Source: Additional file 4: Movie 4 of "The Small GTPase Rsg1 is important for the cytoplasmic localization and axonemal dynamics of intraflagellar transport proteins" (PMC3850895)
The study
The authors use antisense morpholinos to knock down the putative small GTPase Rsg1, a binding partner of the planar cell polarity protein Fuz, in multiciliated cells of the Xenopus laevis embryonic epidermis, and test what Rsg1 does in ciliogenesis and intraflagellar transport (IFT), the system that carries material along the cilium.

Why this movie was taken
It is the knockdown half of a pair; a control cell expressing the same marker is shown in another movie. The axonemes (cilia shafts) of an Rsg1-knockdown multiciliated cell are filmed in a living embryo (stage 26/27) mounted in agarose. The one marker, shown in grey, is GFP-IFT43, a tagged member of the IFT-A complex, which governs return traffic from the cilium tip to the cell body. Single panel, high-speed confocal, 100x objective; 20 frames about 0.5 s apart, about 9.4 s in all. Scale bar 3 µm (lower left); the clock is at lower right, under a colour bar the paper does not explain.

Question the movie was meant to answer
How is GFP-IFT43 distributed along the axonemes when Rsg1 is knocked down, and does it move along them?

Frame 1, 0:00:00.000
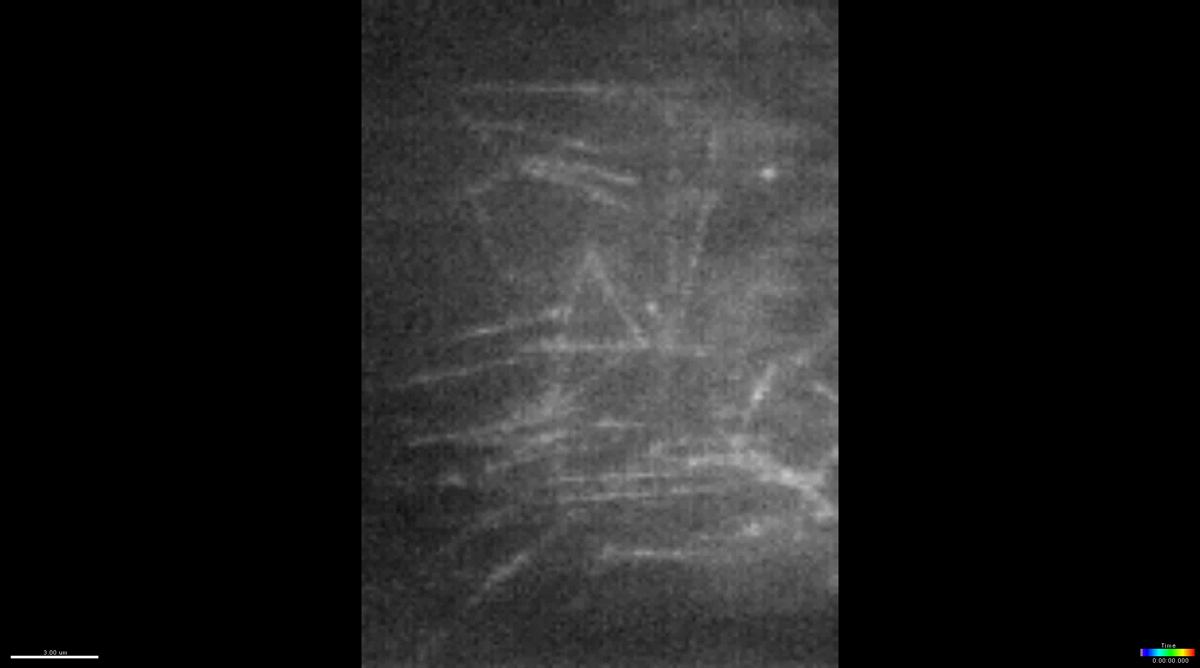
This is part of the ciliary tuft of a multiciliated epidermal cell, which normally bears many motile cilia that beat to drive fluid over the embryo. Each axoneme is a microtubule shaft built and maintained by IFT trains. From other work, kinesin-2 carries the trains to the tip and dynein-2 brings them back, with IFT-A, including IFT43, important for the return trip. Trains are assembled and loaded at the basal body from a cytoplasmic pool, a supply step known to need Rsg1's partner Fuz [PMC9221175]. Knocking down Rsg1 asks whether IFT-A still enters the cilium, and whether it keeps moving there.

At this moment IFT43 is present in the axonemes of the knockdown cell: GFP-IFT43 traces many shafts over several micrometres, so loss of Rsg1 has not abolished entry, though any remaining Rsg1 could contribute. Most shafts are labelled as continuous lines, some with brighter stretches that could be accumulations or overlapping cilia. In the matching control, IFT43 is instead broken into bright, discrete puncta, as expected of trains. Only two compact spots stand out here, one in the upper tuft and one at the foot of an angular outline; either could be concentrated IFT43 or a cilium seen end-on. The angular outline probably reflects bent or crossing axonemes, and the diffuse haze out-of-focus cilia or cytoplasmic marker. One frame cannot separate moving from stationary IFT43.

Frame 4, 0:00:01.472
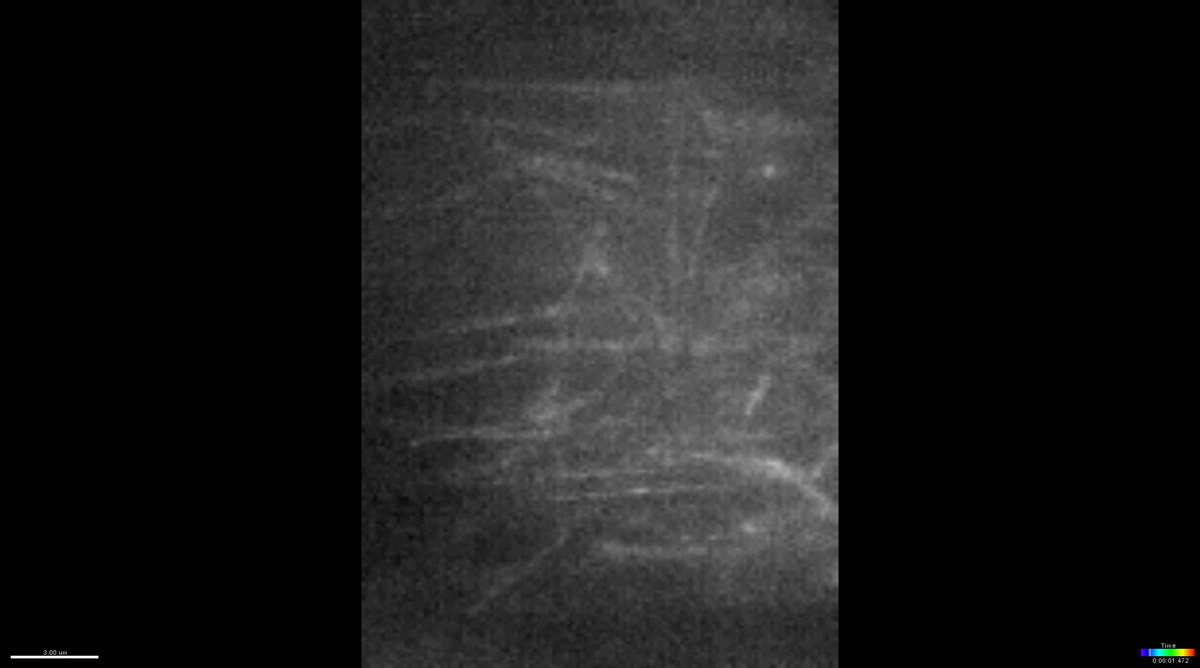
The knockdown cell's axonemes are mostly holding position, although some bend or leave the focal plane. Freely beating *Xenopus* cilia complete many strokes per second, so they would probably jump between samples. Cilia of the matching control, filmed for the same purpose, are held about as still, so the mounting rather than the knockdown probably restrains them. In the angular outline, one arm bows and fades while the other persists, favouring two crossing axonemes over one bent shaft.

IFT43 remains along the shafts, and its strongest accumulation, on the curved bundle, stays put, as does the compact spot in the upper tuft. The other compact spot, at the foot of the angular outline, holds its place for half a second and is gone by the next sample, so it probably left the focal plane. A compact patch appears on one of two parallel axonemes, and later another on its neighbour. These could be passing trains, but neither has yet been followed along its shaft. IFT43 in cultured mammalian cilia moves at about 0.45 µm/s [PMC4171540], and trains in the control at roughly 0.7 µm/s, so a train would advance only about 0.2 to 0.4 µm per sample. Directed transport is thus neither shown nor excluded. The whole field dims by about 13% while the shafts keep their contrast, so this is probably bleaching, not IFT43 loss.

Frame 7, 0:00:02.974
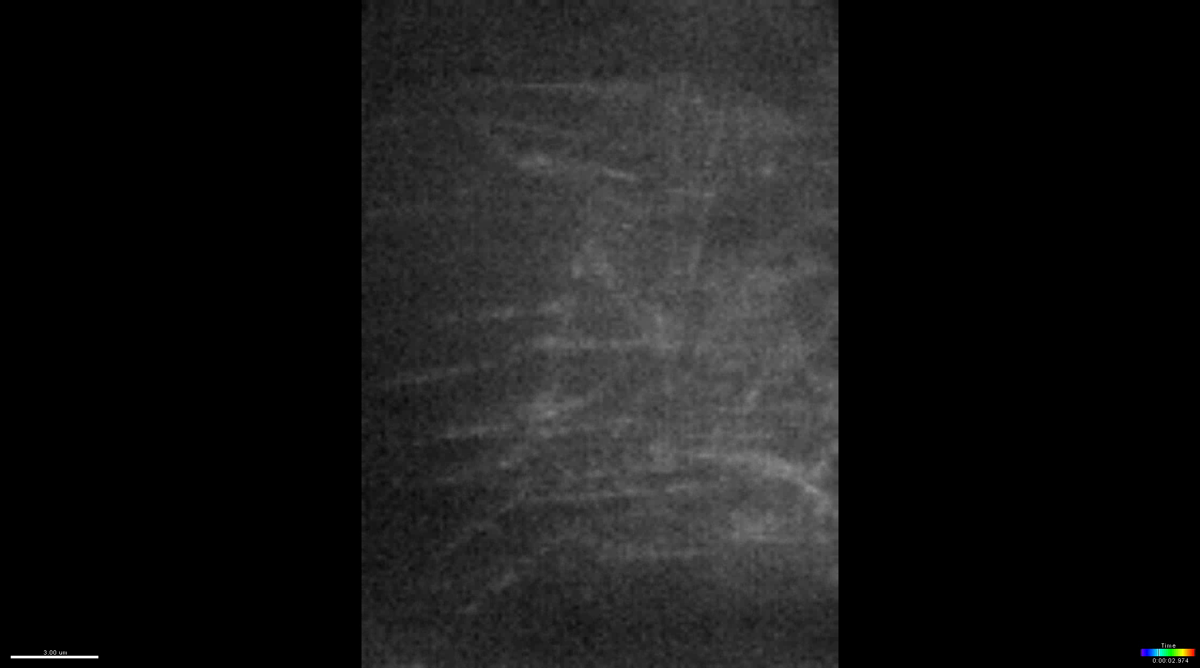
IFT43 in the knockdown cell mostly holds its places along the axonemes, but two faint patches now appear to move. The patch on the lower of the two parallel axonemes advances about half a micrometre in each of the first two samples, dimming into a faint smear as it goes. On a shaft just below the mid-tuft patch, a second bright point shifts about 0.5 µm over one second, away from the haze. Both paces, about 1 and 0.5 µm/s, suit IFT trains, so some transport may survive. Both are faint and short-lived, however, and a crossing cilium could slide in the same way. Without knowing which end of these shafts is the base, their direction cannot be called anterograde or retrograde.

Elsewhere the accumulation on the curved bundle persists, dimmer, and on the tilted pair in the upper tuft a stretch at one end stays put while the rest becomes patchier. A train at the control's pace would have travelled about 1 µm, so these are not behaving like steady trains; stalled IFT-A or a lasting overlap of cilia would fit. The cilia themselves also change: a short oblique segment lengthens and then fades, and another shaft comes into view beside a neighbour at the tuft's lower edge. These are probably cilia tilting through the focal plane, not axonemes growing or IFT43 being redistributed.

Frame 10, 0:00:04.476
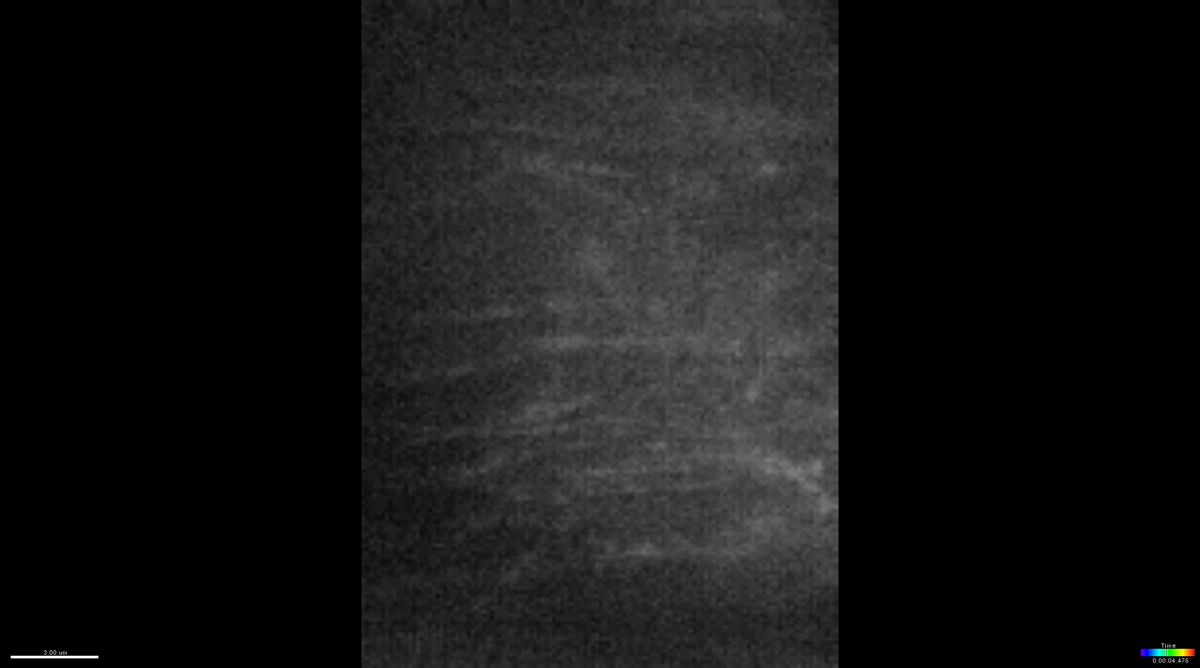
The knockdown cell's cilia are shifting against one another, and this accounts for much of the apparent redistribution of IFT43. A bright patch in the middle of the tuft first compacts, then opens into a wedge and resolves into several fine, diverging shafts, so it was probably largely overlapping cilia rather than one IFT-A accumulation. The tilted pair in the upper tuft also separates briefly before fading, which weakens my earlier suggestion that its steady stretch was stalled IFT-A.

The best candidate for a moving train is the bright point below the mid-tuft patch. It continues the same way, and by 4.48 s has covered about 1.4 µm in 2.5 s, roughly 0.6 µm/s, which is close to trains in the control. It now lies slightly to one side of the shaft it began on, so it may ride on a neighbouring cilium, or be a crossing point that slides as cilia tilt.

A small spot on the oblique cilium above the curved bundle keeps its place instead, while the visible shaft switches from below it to above it. It lies within about 0.2 µm of that cilium's brightest point in the earlier frames, which fits a stationary accumulation, but also a bend or the point where a tilted shaft crosses the focal plane. The curved bundle persists too, with the side branch at its end that has come and gone since the first second, so its brightness probably comes partly from several axonemes.

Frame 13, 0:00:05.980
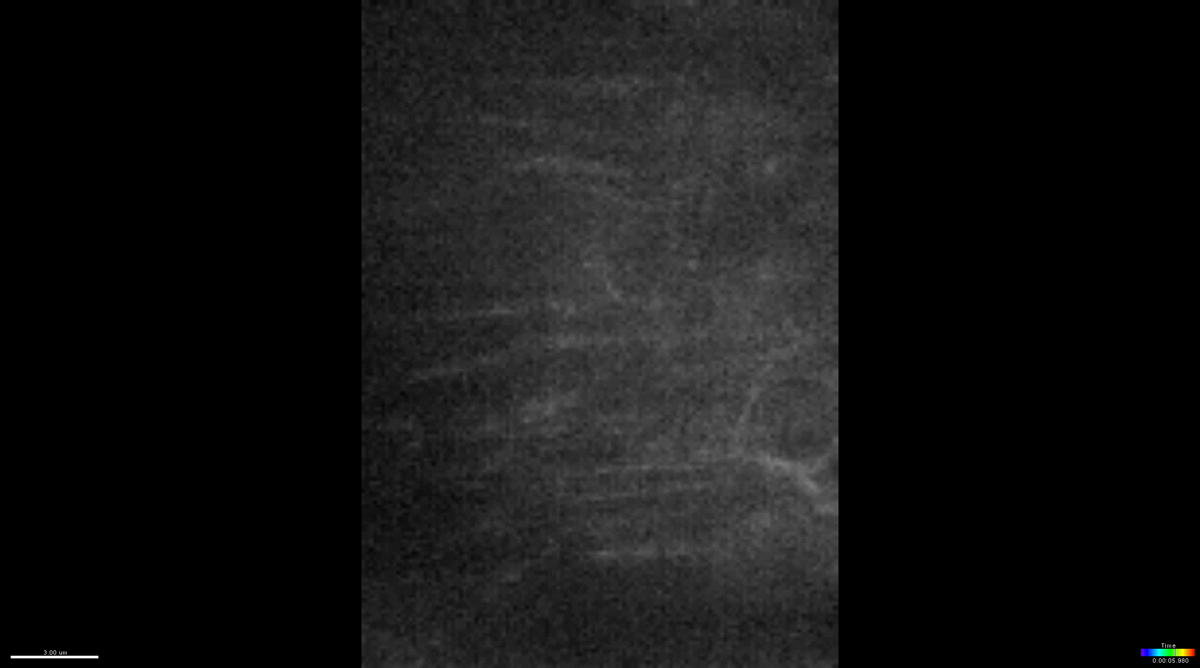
The knockdown cell's cilia keep bending and separating, and IFT43 appears wherever a shaft enters focus. The oblique cilium above the curved bundle now shows as a curved, fairly evenly labelled shaft running down toward the bundle. The small spot on it has given way to this longer stretch, so that spot was probably a bend or the part of the shaft then in focus, not a pool of stalled IFT43.

The curved bundle first looks like a smooth arc, then its side branch stands out again as a clear fork while its brightest stretch shortens. Axonemes diverging from a shared overlap explain this recurring branch better than IFT-A moving along one shaft. Two parallel axonemes beside it are sharper, with IFT43 along much of their visible length and no discrete train on either.

A diffuse patch in the middle of the tuft does stay put as nearby shafts fade, but overlap or stalled IFT-A could both explain it. The point that crept along below it can no longer be traced, and no other patch can be followed along a shaft over this interval. Transport, if it continues, is sparse or too faint to see.

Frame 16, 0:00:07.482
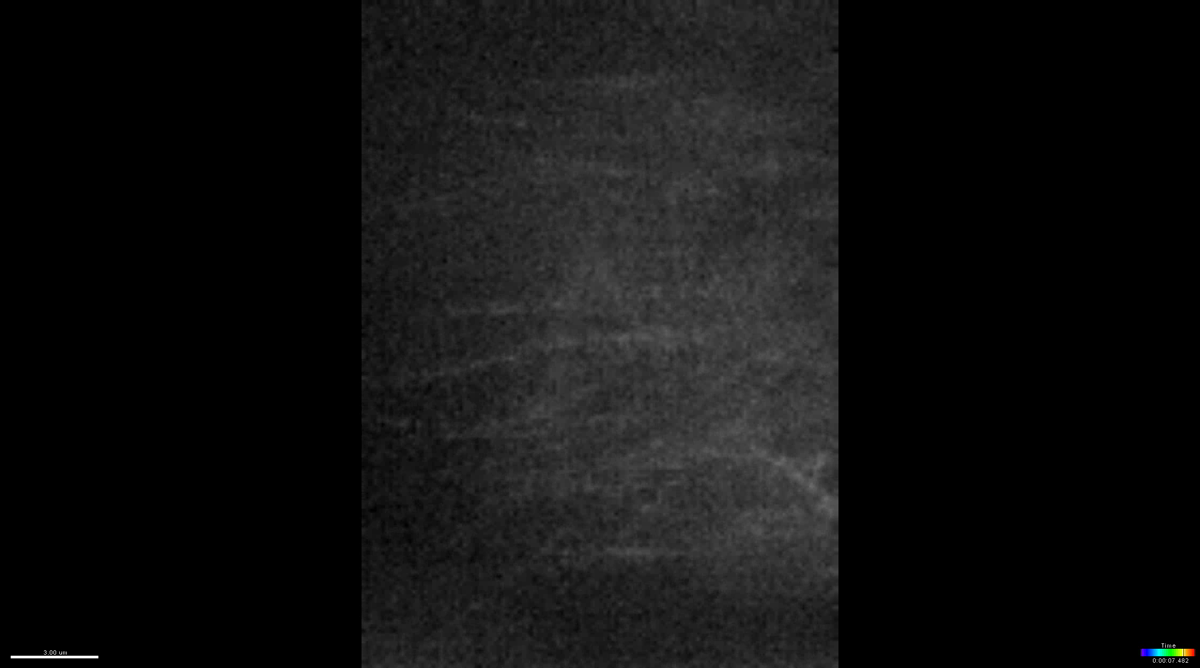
The knockdown cell's cilia continue to tilt and separate, so focus still governs where IFT43 seems to gather. The diffuse mid-tuft patch breaks into thin, roughly parallel streaks and then largely fades; it now looks more like overlapping axonemes than the stalled IFT-A I left open. The oblique cilium bends for about a second, then drops from view, while the curved bundle loses its side branch, dims and regains a small fork, as crossing cilia would.

Just above the mid-tuft patch, two shafts that have lain there since the start now line up end to end over about 10 µm, labelled along most of that length. They were offset from each other earlier, so they are probably two cilia rather than one long axoneme. The brightest stretch ends up farther along, but it spreads out and dims in between, so this cannot be called a moving train. The compact spot in the upper tuft, also present from the start, keeps its place while fading; without a visible shaft, it could be stationary IFT43 or a cilium seen end-on.

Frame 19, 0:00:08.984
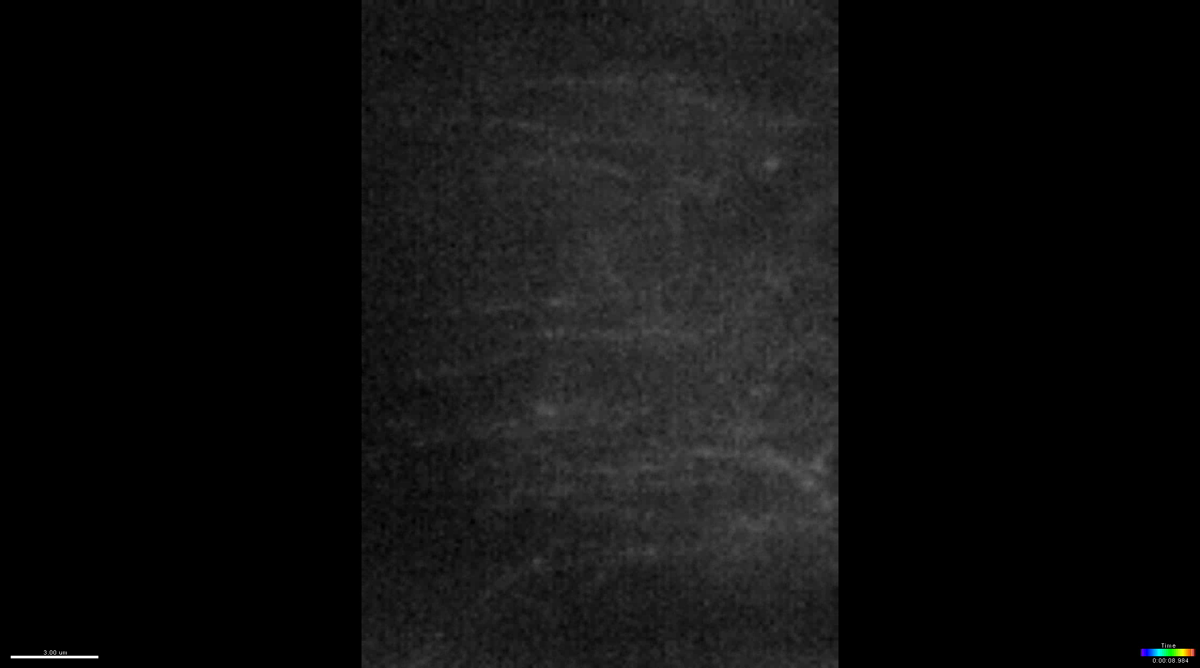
The knockdown cell retains IFT43 in its axonemes, and two small concentrations of it hold their places while the cilia around them shift. The upper-tuft spot blurs and then returns compact and bright at the same site, so its earlier fading was probably loss of focus. The mid-tuft patch also re-forms where it had been and condenses into a spot, so I leaned too firmly toward overlapping axonemes there. Stalled IFT-A would fit both, but so would a repeatedly focused crossing point or a cilium seen end-on.

The curved bundle's brightest point also stays put for about a second, but at its fork, where overlapping axonemes could brighten it. The two aligned shafts above the mid-tuft patch are offset again, as two separate cilia would be. An oblique shaft returns to view at the lower edge, with a small bright point at its inner end, probably by tilting. No patch can be followed moving along a shaft over this interval. In the control, trains can be followed for several seconds at a time, so IFT-A movement here looks reduced, although the weaker, bleached signal would hide faint trains.

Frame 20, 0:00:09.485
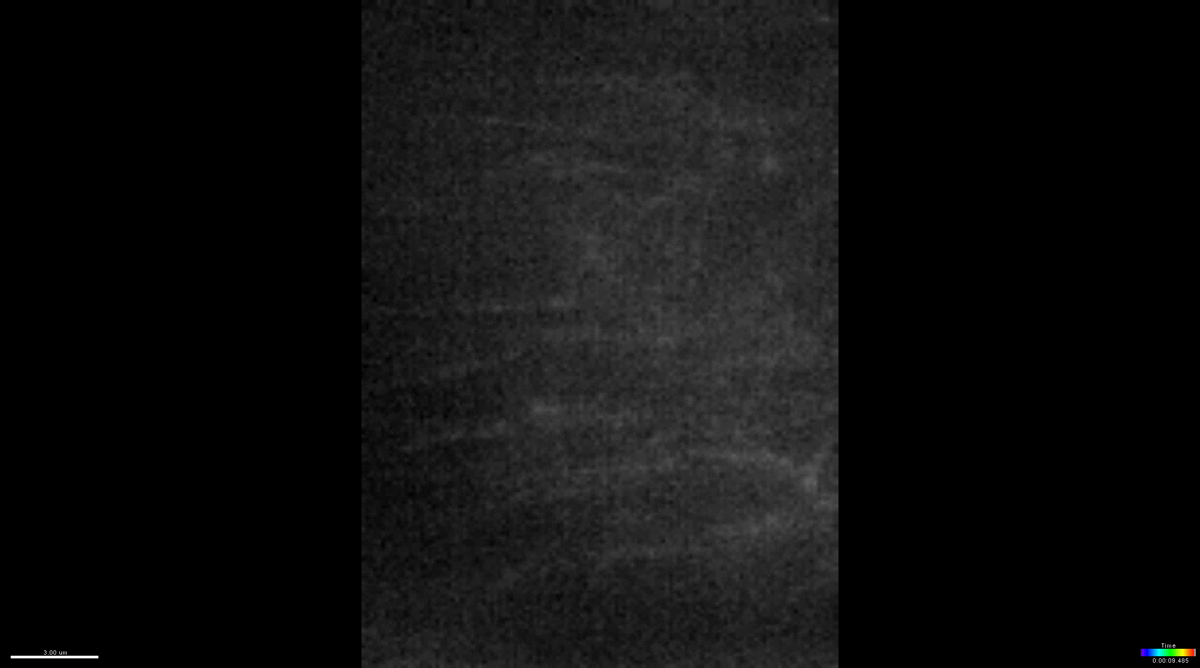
The knockdown cell's IFT43 concentrations stay essentially in place over this last half second. The upper-tuft spot softens and shifts only about 0.1 µm, and the bright point at the curved bundle's fork persists. The mid-tuft patch broadens, its brightest point moving about 0.4 µm within it; that is as far as a train might go, so only the patch's longer history argues that it is held. IFT-A fixed in place fits, although a crossing point or end-on cilium would also stay still.

Around them, the cilia keep tilting. Of the two offset shafts above the mid-tuft patch, the left one shows over about 5 µm, the length it had at the start, while its partner fades, so focus rather than growth changes what is seen. The oblique shaft at the lower edge largely disappears, while the shaft beside it, visible through most of the movie, shows a curved end.

Across the movie, IFT43 enters and lines the axonemes despite Rsg1 knockdown, but mostly as continuous label rather than trains. Two faint patches, between about 1.5 and 4.5 s, are the only plausible movers. The matching control shows bright puncta running both ways along single cilia, one group at about 0.7 µm/s, so reduced IFT-A movement is the best reading, with some transport possibly left.

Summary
Multiciliated cells build and maintain their cilia with IFT trains. In other systems, kinesin-2 carries trains to the tip and dynein-2, helped by IFT-A, brings them back. In this Rsg1-knockdown cell, GFP-IFT43 reports where IFT-A sits. At 0 s it lines many axonemes over several micrometres as mostly continuous label, with a few brighter stretches and two compact spots, one of which is gone by 1 s. Most of the pattern then holds its place, but two faint patches appear to move: one at about 1 µm/s on a parallel axoneme from 1.47 s, and one at about 0.6 µm/s, covering some 1.4 µm between 2 and 4.5 s. From 4.48 to 7.48 s, slow bending and tilting become the main source of change: shafts leave focus, the curved bundle's side branch comes and goes, and the mid-tuft patch splits and fades. By 8.98 to 9.49 s that patch has re-formed in place, and the upper-tuft spot, present throughout, is compact near its original site. IFT43 still lines axonemes at the end. The field loses about half its brightness steadily while the shafts keep most of their contrast, which is probably bleaching.

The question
Distribution is fairly clear: IFT43 enters the axonemes despite knockdown and lines them (0 s, and again at 5.98 s on sharp parallel shafts). Fine variation along the shafts is no greater than in the nearby background, whereas control shafts are about three times as variable, broken into bright puncta. Some bright stretches are probably overlapping cilia. Movement is strongly reduced compared with the control, where puncta run in both directions and one can be followed for about 4 s at 0.7 µm/s. Trains as bright as those would have been visible here. The upper-tuft spot and mid-tuft patch stay near their original sites, which allows for stalled IFT-A. The two faint movers leave room for some remaining transport, though sliding crossings of cilia could mimic them. Fainter trains could be missed, one cell per condition is compared, and the base of each shaft is not identified, so which direction fails cannot be read.

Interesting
1. The upper-tuft spot shifts only about 0.4 µm in 9.5 s, roughly in step with the uppermost shaft, suggesting shared drift. It could be IFT-A stalled at a tip or on a shaft, or a cilium seen end-on. I am confident it stays, but not why. A second axoneme or tip marker and photobleaching recovery would test this.

2. The cilia tilt slowly instead of beating visibly. Control cilia are held about as still, so the mounting probably restrains both, and this movie says nothing about whether loss of Rsg1 impairs motility. I am moderately sure of this. High-speed imaging of unrestrained knockdown, control and rescued cells would test motility.

3. Most axonemes run roughly parallel, but several lie obliquely or almost crosswise (0 s). A review reports that Rsg1 knockdown disorganises apical basal bodies, which Fuz knockdown does not [PMC9221175], so misoriented bases are possible. Control cilia also lie at many angles here, so passive bending is equally plausible. My confidence is low. Basal body and rootlet markers would measure orientation directly.

